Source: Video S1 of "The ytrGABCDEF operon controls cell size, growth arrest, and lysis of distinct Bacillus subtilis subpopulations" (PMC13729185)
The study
The authors compare wild-type B. subtilis with strains lacking all or parts of the ytr operon, which encodes putative ABC transporter components and a repressor, YtrA. Earlier work linked the operon to cell wall homeostasis and cold adaptation. They examine the strains by microscopy at different temperatures.

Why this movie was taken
It is the wild-type (strain 168CA) reference for a set of timelapses of ytr mutants. Overnight cultures grown at 37°C were diluted and grown in liquid at 24°C for 4 h, readjusted to OD600 0.05, and spotted on a film of 1.2% agarose with 10% LB, surrounded by LB and sealed under a coverslip. Single panel, phase contrast only, no fluorescent marker or drug. Recorded at 24°C, one image every 5 min for 6 h (73 frames). Field of view 134.5 µm (about 0.11 µm per pixel at 1200 pixels). No clock or scale bar is visible in the frames shown.

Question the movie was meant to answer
How do individual wild-type cells and their descendants behave over 6 h at 24°C, as a baseline for the mutants?

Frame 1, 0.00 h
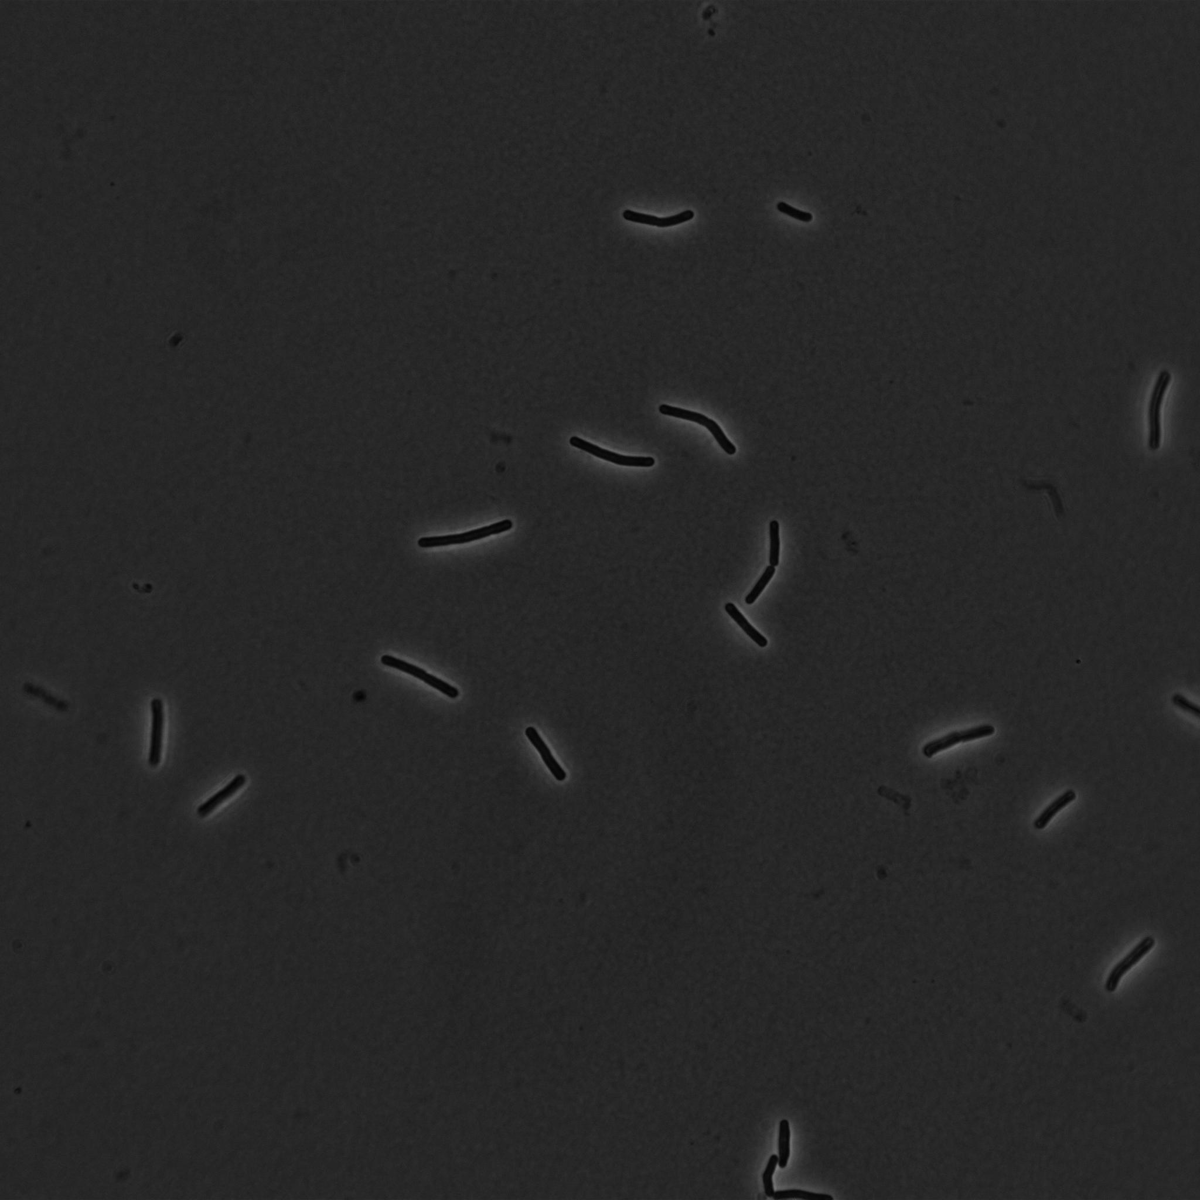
These are wild-type *B. subtilis*, rods that keep their shape with a thick peptidoglycan wall. In this species, work elsewhere shows that MreB-associated synthases insert new wall along the cylinder while autolysins cut old wall so that it can stretch. FtsZ then directs a septum at mid-cell, and autolysins later split the sister cells apart, so sisters can stay joined as chains for a time. Growth at 24°C is well below the optimum, which slows metabolism and stiffens membranes. The movie asks how faithfully lineages elongate, divide and survive there with the ytr operon intact, since the mutants will be judged against this.

The founders look intact and apparently mid-growth, as expected after 4 h in liquid at 24°C: about 17 well-separated rods or short chains are evenly phase-dark, meaning dense, retained cytoplasm. Their lengths run from roughly 3.5 to 10 µm at a fairly constant width, so they are probably at different cell-cycle stages. The longer, kinked ones are probably sisters already divided by septa that phase contrast does not resolve; one pair near the centre is visibly notched at its junction. A few pale, rod-shaped remnants are probably ghosts of cells that lysed before filming, so some death may precede the movie. Growth rate cannot yet be judged.

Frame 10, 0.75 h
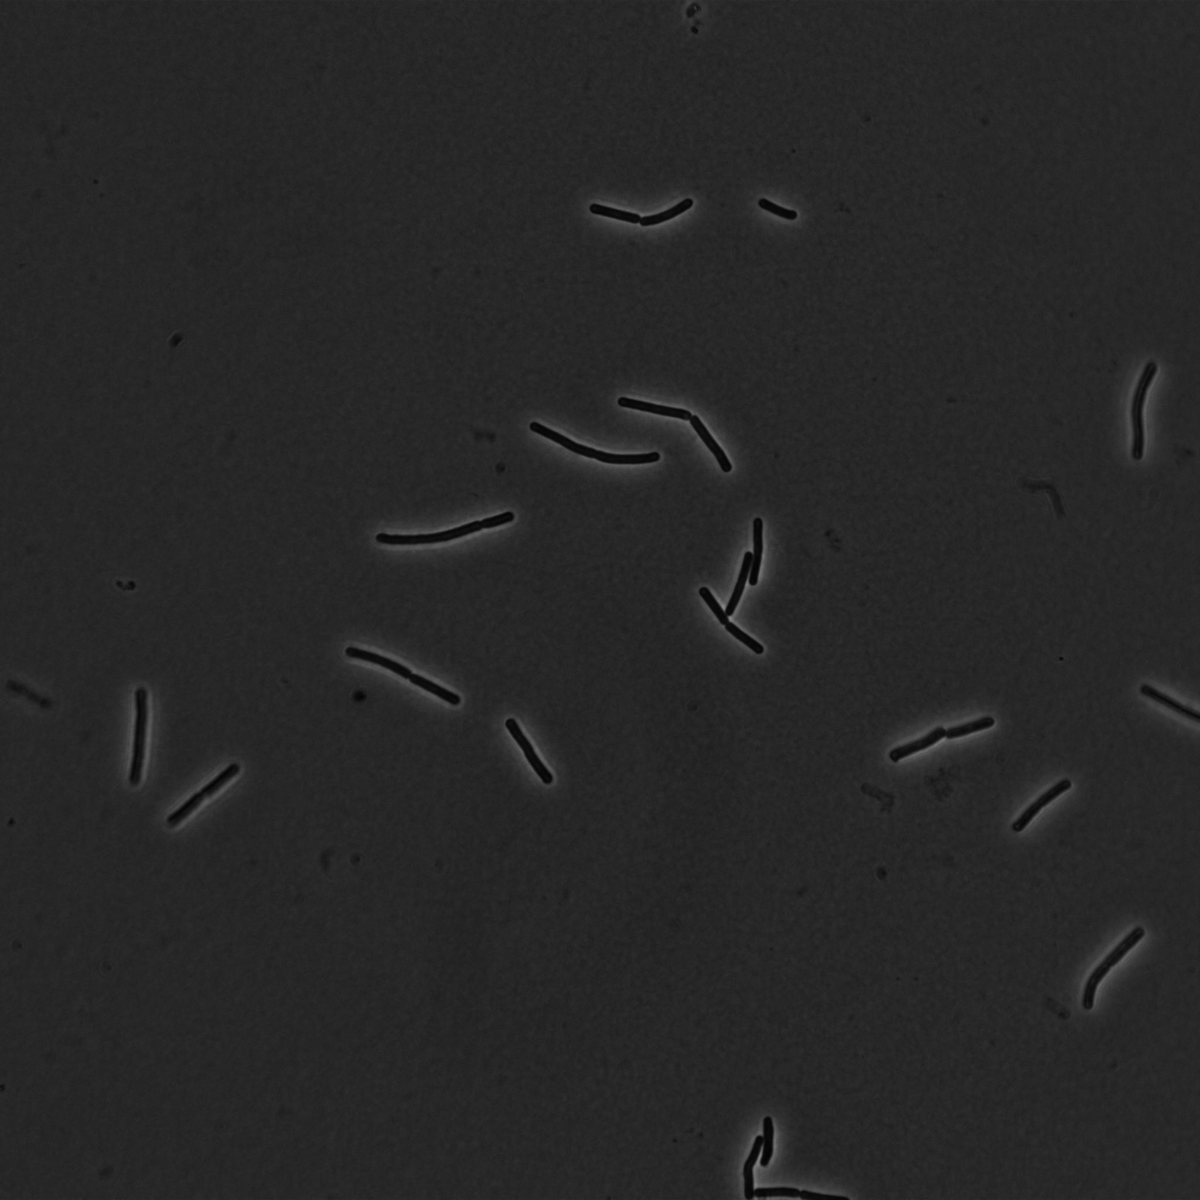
Most founders are elongating quickly for 24°C. Tracked rods have lengthened about 1.5-fold in 45 min without obvious widening, which implies length doubling in roughly 1.2–1.4 h if growth is exponential. Wall synthesis and wall cutting are therefore probably well balanced along the cylinder. The population is uneven, though: the shortest rod gained only about 11%, one rod below the centre about 21% and the upper-right rod about 27%, perhaps because they are still adapting or were damaged earlier.

Sister cells are also becoming distinct. Kinks in the topmost long founder and the arched one have sharpened into junctions, supporting septa already present or nearly complete at the start; autolysins are probably now splitting them. The notched central pair went further: by about 0.5 h its sisters' poles had slipped past each other, and continued growth leaves them overlapping side by side. Their neighbour, smooth at first, is now notched near its middle.

No intact founder lysed. The pale remnants did not grow, consistent with ghosts.

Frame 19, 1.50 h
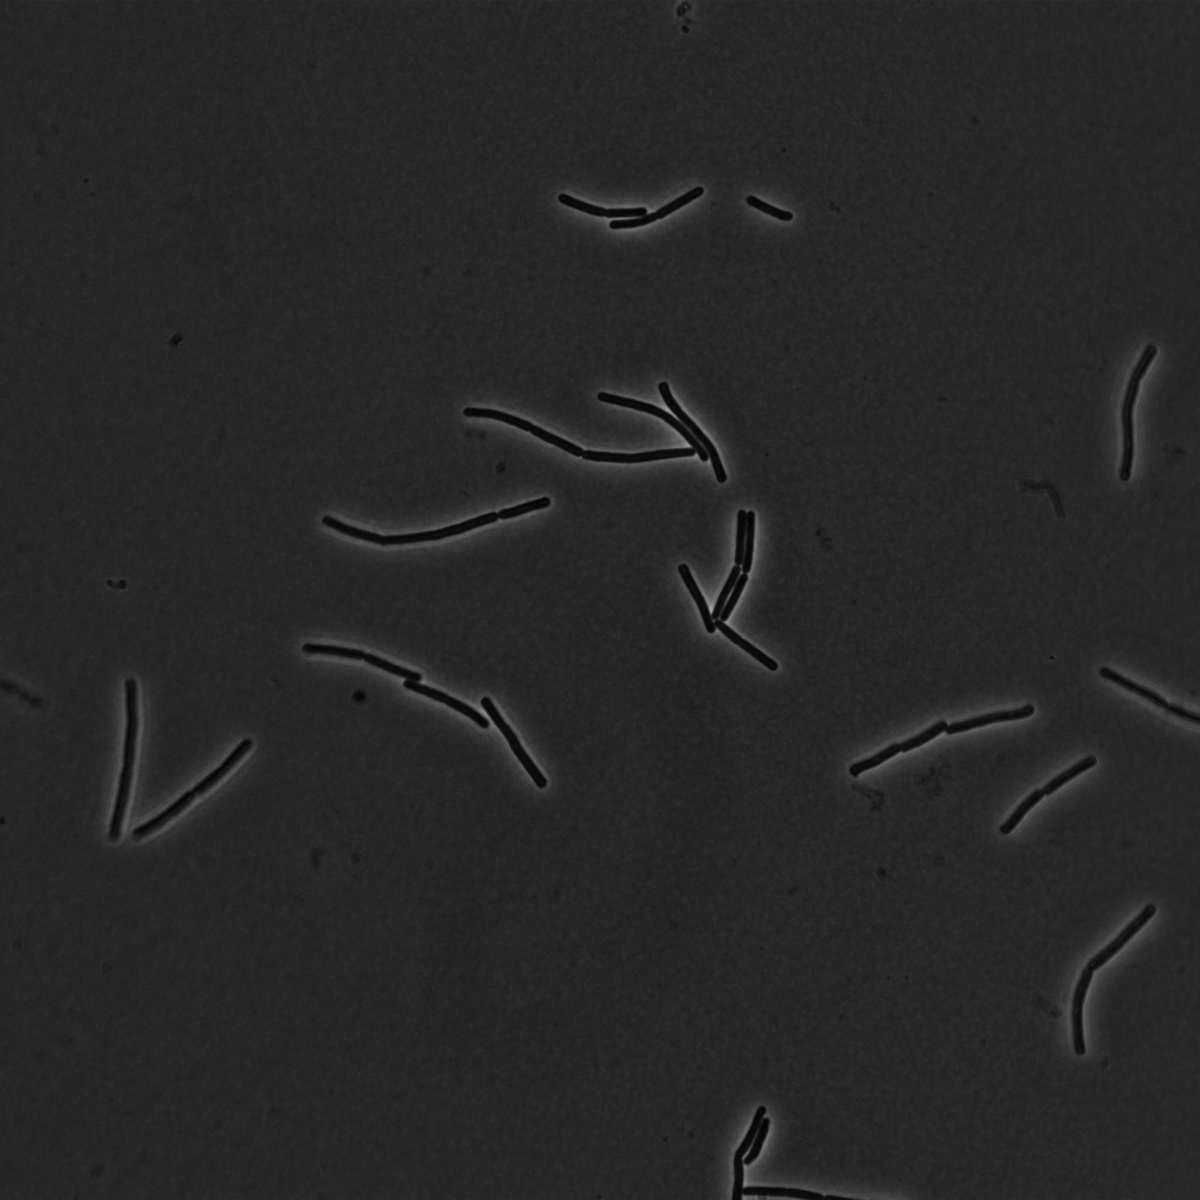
The founders are growing faster now. Most cells or chains gained about 1.7-fold in length at roughly constant width, implying a doubling time near 1 h, against 1.2–1.4 h before. They are probably recovering from dilution and spotting. The rod below the centre, nearly stalled earlier, gained about 45%, so its slowness was probably adaptation rather than damage. The shortest rod still lags, at about 25%.

Division keeps pace, but separation varies between lineages. Sisters slip past each other at about 1.0 h in the kinked upper-central pair, by 1.33 h in the topmost pair and by 1.5 h in the lower-left chain. Elongation probably compresses chains held by friction with the pad, pushing poles apart once autolysins weaken the junction. The overlapped central sisters now lie flush, each notched at mid-length, so a new division is visible. Other lineages stay end-to-end, and the leftmost rod reaches about 17 µm without a clear junction, probably hiding septa. Septation thus seems to run ahead of splitting. No intact cell lysed.

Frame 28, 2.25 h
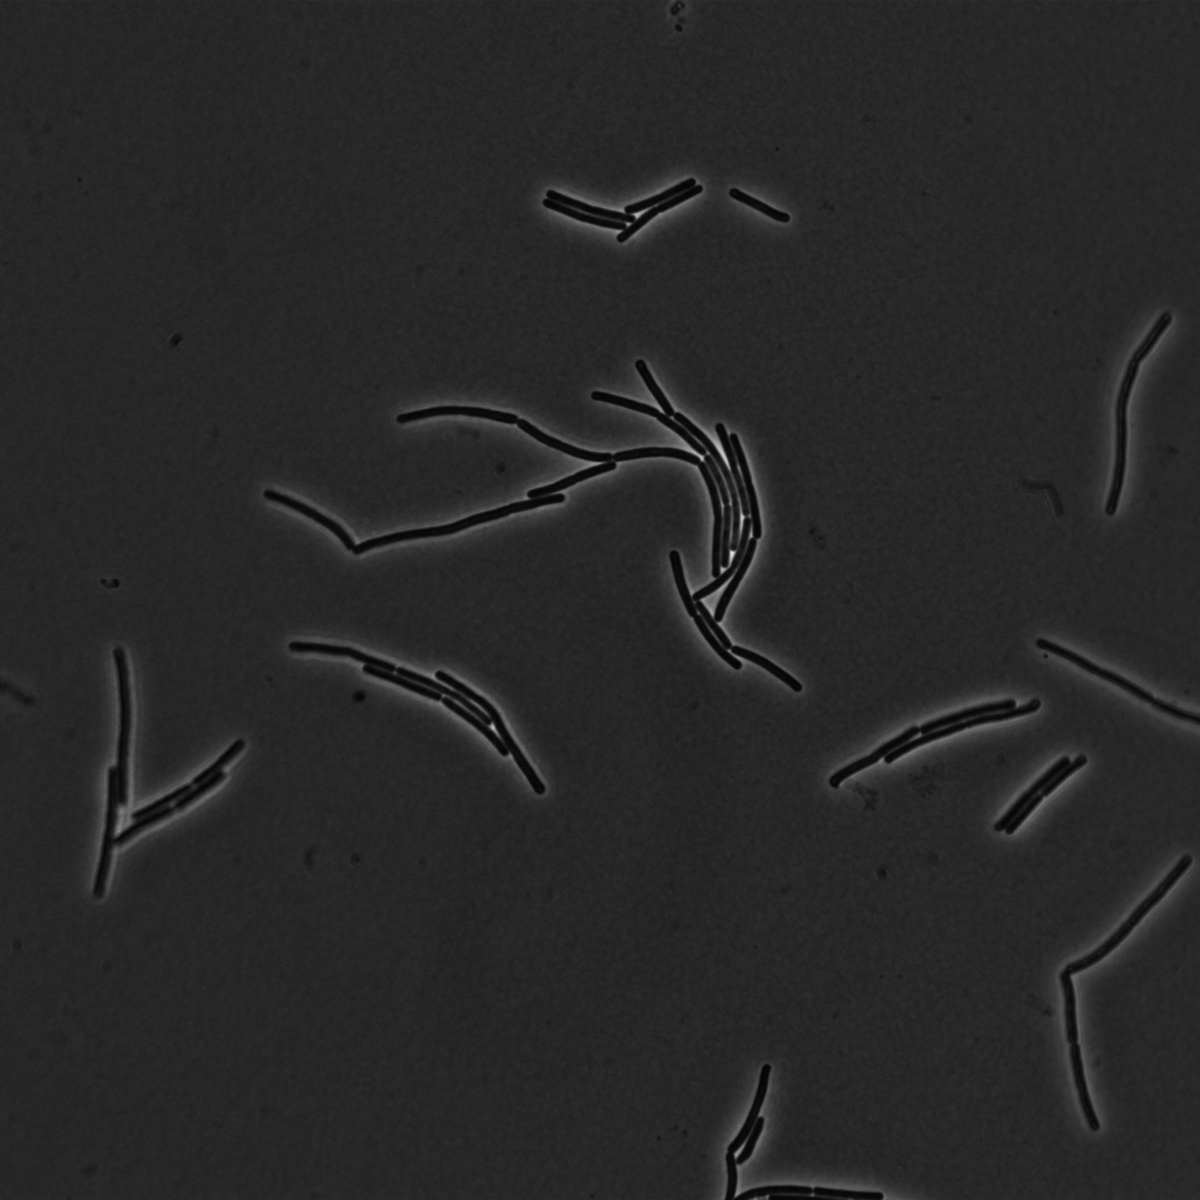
The growing chains are folding into side-by-side bundles as earlier divisions turn into physical separation. Most lineages lengthened about 1.8-fold at steady width, a doubling time of about 0.8–0.9 h, so growth is still speeding up slightly. Even the shortest rod gained about a third, more than in either earlier interval, which favours slow adaptation over damage.

The leftmost rod's sisters slip past each other by about 2.2 h, confirming that it hid a septum. In the left-central chain, the end cell meets the chain above it at about 2.0 h and its sister slides past soon afterward. This supports the idea that growth compresses weakened junctions, since contact there stopped the chain extending freely.

Unrelated lineages also meet: from about 1.75 h, the upper-central cells elongate alongside the central sisters, bending as they align. Growth and steric contact can explain this without motility. The long cell at far right has only a shallow kink, so splitting still varies. No intact cell lysed.

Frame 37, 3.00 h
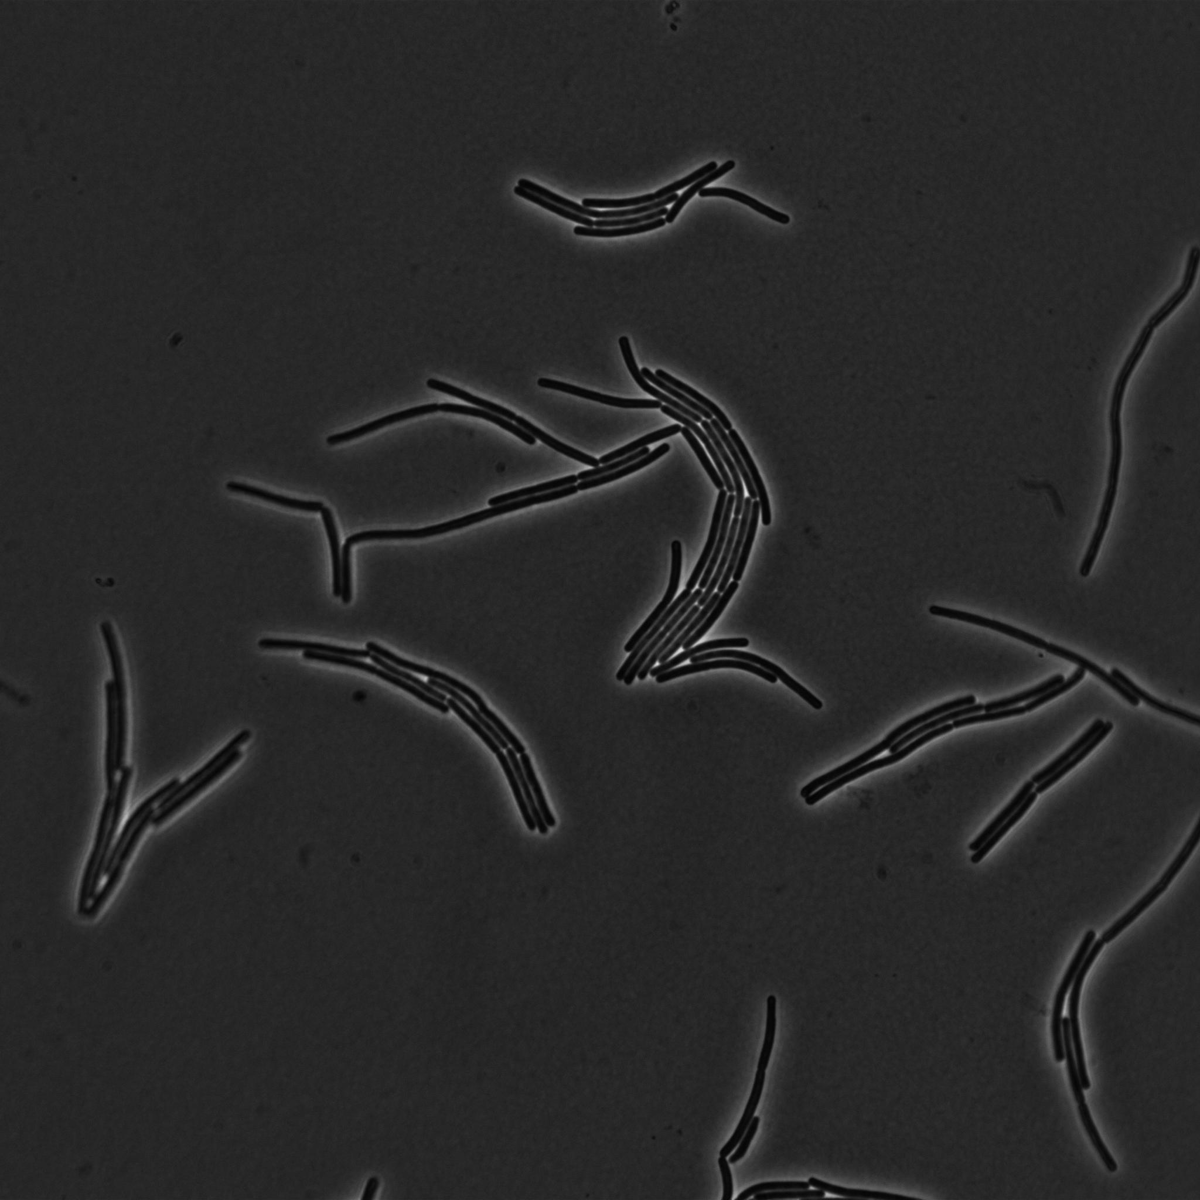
Growth has probably reached a plateau: measurable lineages lengthened about 1.65–1.8-fold, a doubling time near 0.9–1 h, without further clear acceleration. The shortest rod gained roughly 50%, so it continues to recover. At 2.6–2.7 h its inner pole meets the end of the topmost bundle, and by 3.00 h the rod is bending beneath it, so this slow lineage now grows against a neighbour.

Growth force now shapes the colony. In the central bundle, cells lie parallel with several junctions lined up across neighbours, suggesting related cells divide at similar times. By 2.67 h the bundle's elongating end has pushed into the crossing chain, which breaks or hinges there; one part aligns with the bundle while the other splays away.

Sister slippage continues at the lower-right kink from about 2.33 h, in the upper-left chain by 2.67 h and in the far-right chain by 3.00 h. The left-central chain instead folds outward, its sister poles staying together, probably because that junction bends before it splits. The upper-right lineage stays end-to-end, with at least 39 µm inside the field, probably a chain with hidden septa. No intact cell lysed.

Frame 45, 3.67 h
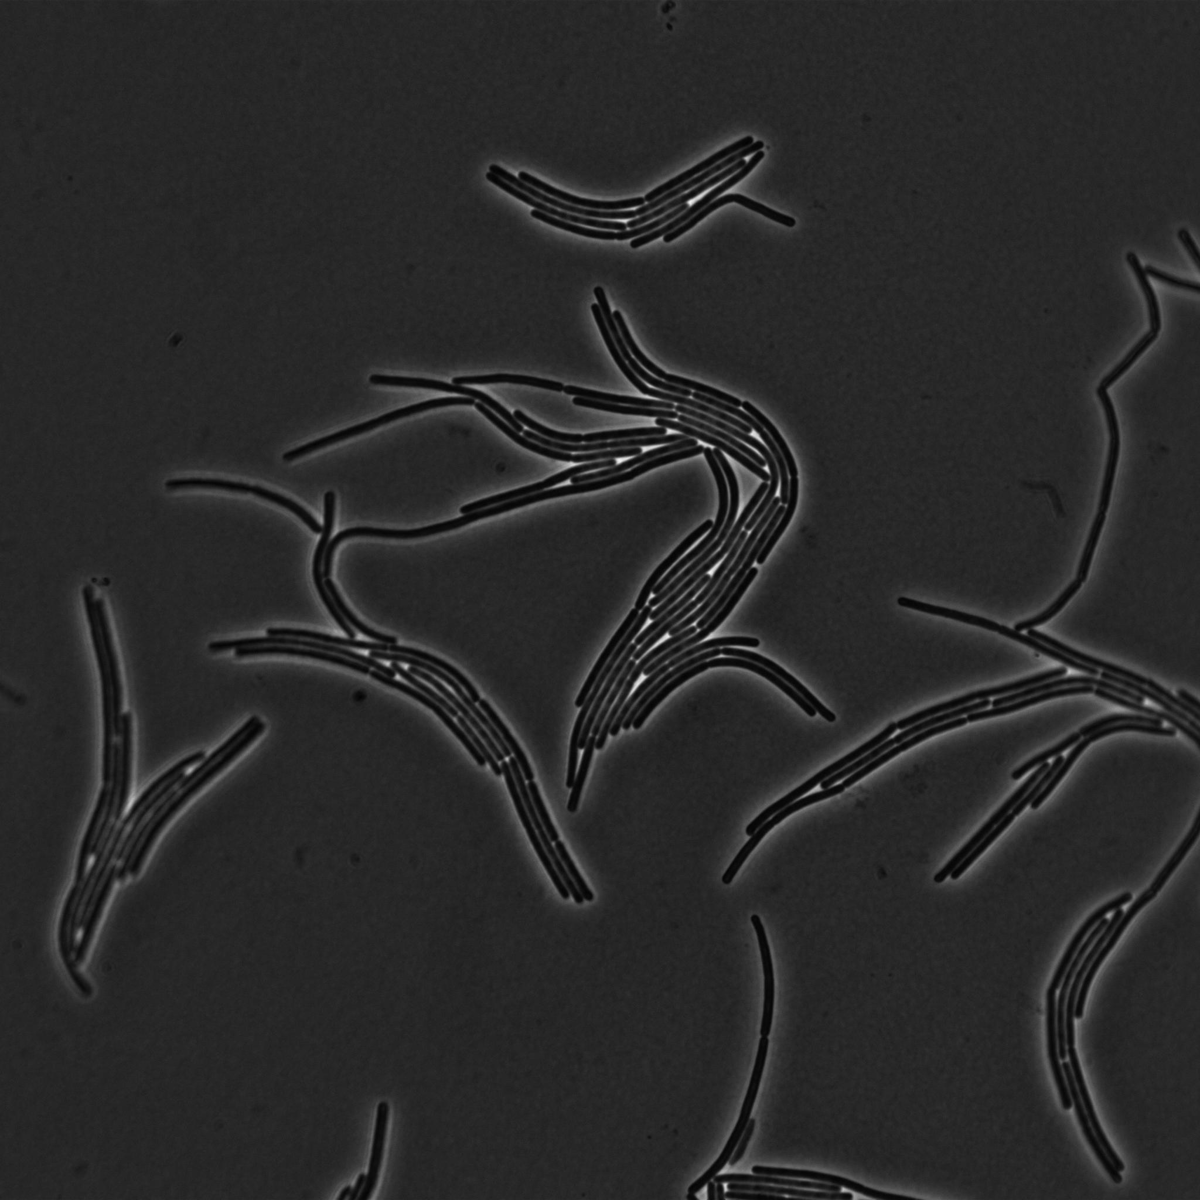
Growth holds steady: three measurable cells or segments lengthened about 1.6–1.7-fold in 40 min, a doubling time near 0.9–1 h, consistent with the plateau. Mechanical stress, rather than faster growth, now changes the colony's shape.

The upper-right chain, nearly smooth at 3.00 h, develops a sharp hinge near its outer end by about 3.2 h and buckles into straight segments afterwards. Intact wall would probably curve smoothly, so these angles support hidden septa that are partly cleaved. The first hinge forms before the chain's lower pole reaches the right lineage at about 3.5 h, so drag along the pad, or a contact outside the field, probably supplied the compression. In the left-central chain, the outer hinge of the fold gives way by 3.08 h, so the joined poles seen earlier were only a delay.

The central bundle shears at its bend from about 3.25 h: cells slide into the inner curve and curl there, while the lower end lengthens. Its splayed inner cell lies flush with its neighbours by 3.58 h, as crowding aligns it. Lineages meet at both right and left. The bright slivers are spaces between cells, and no intact cell lysed.

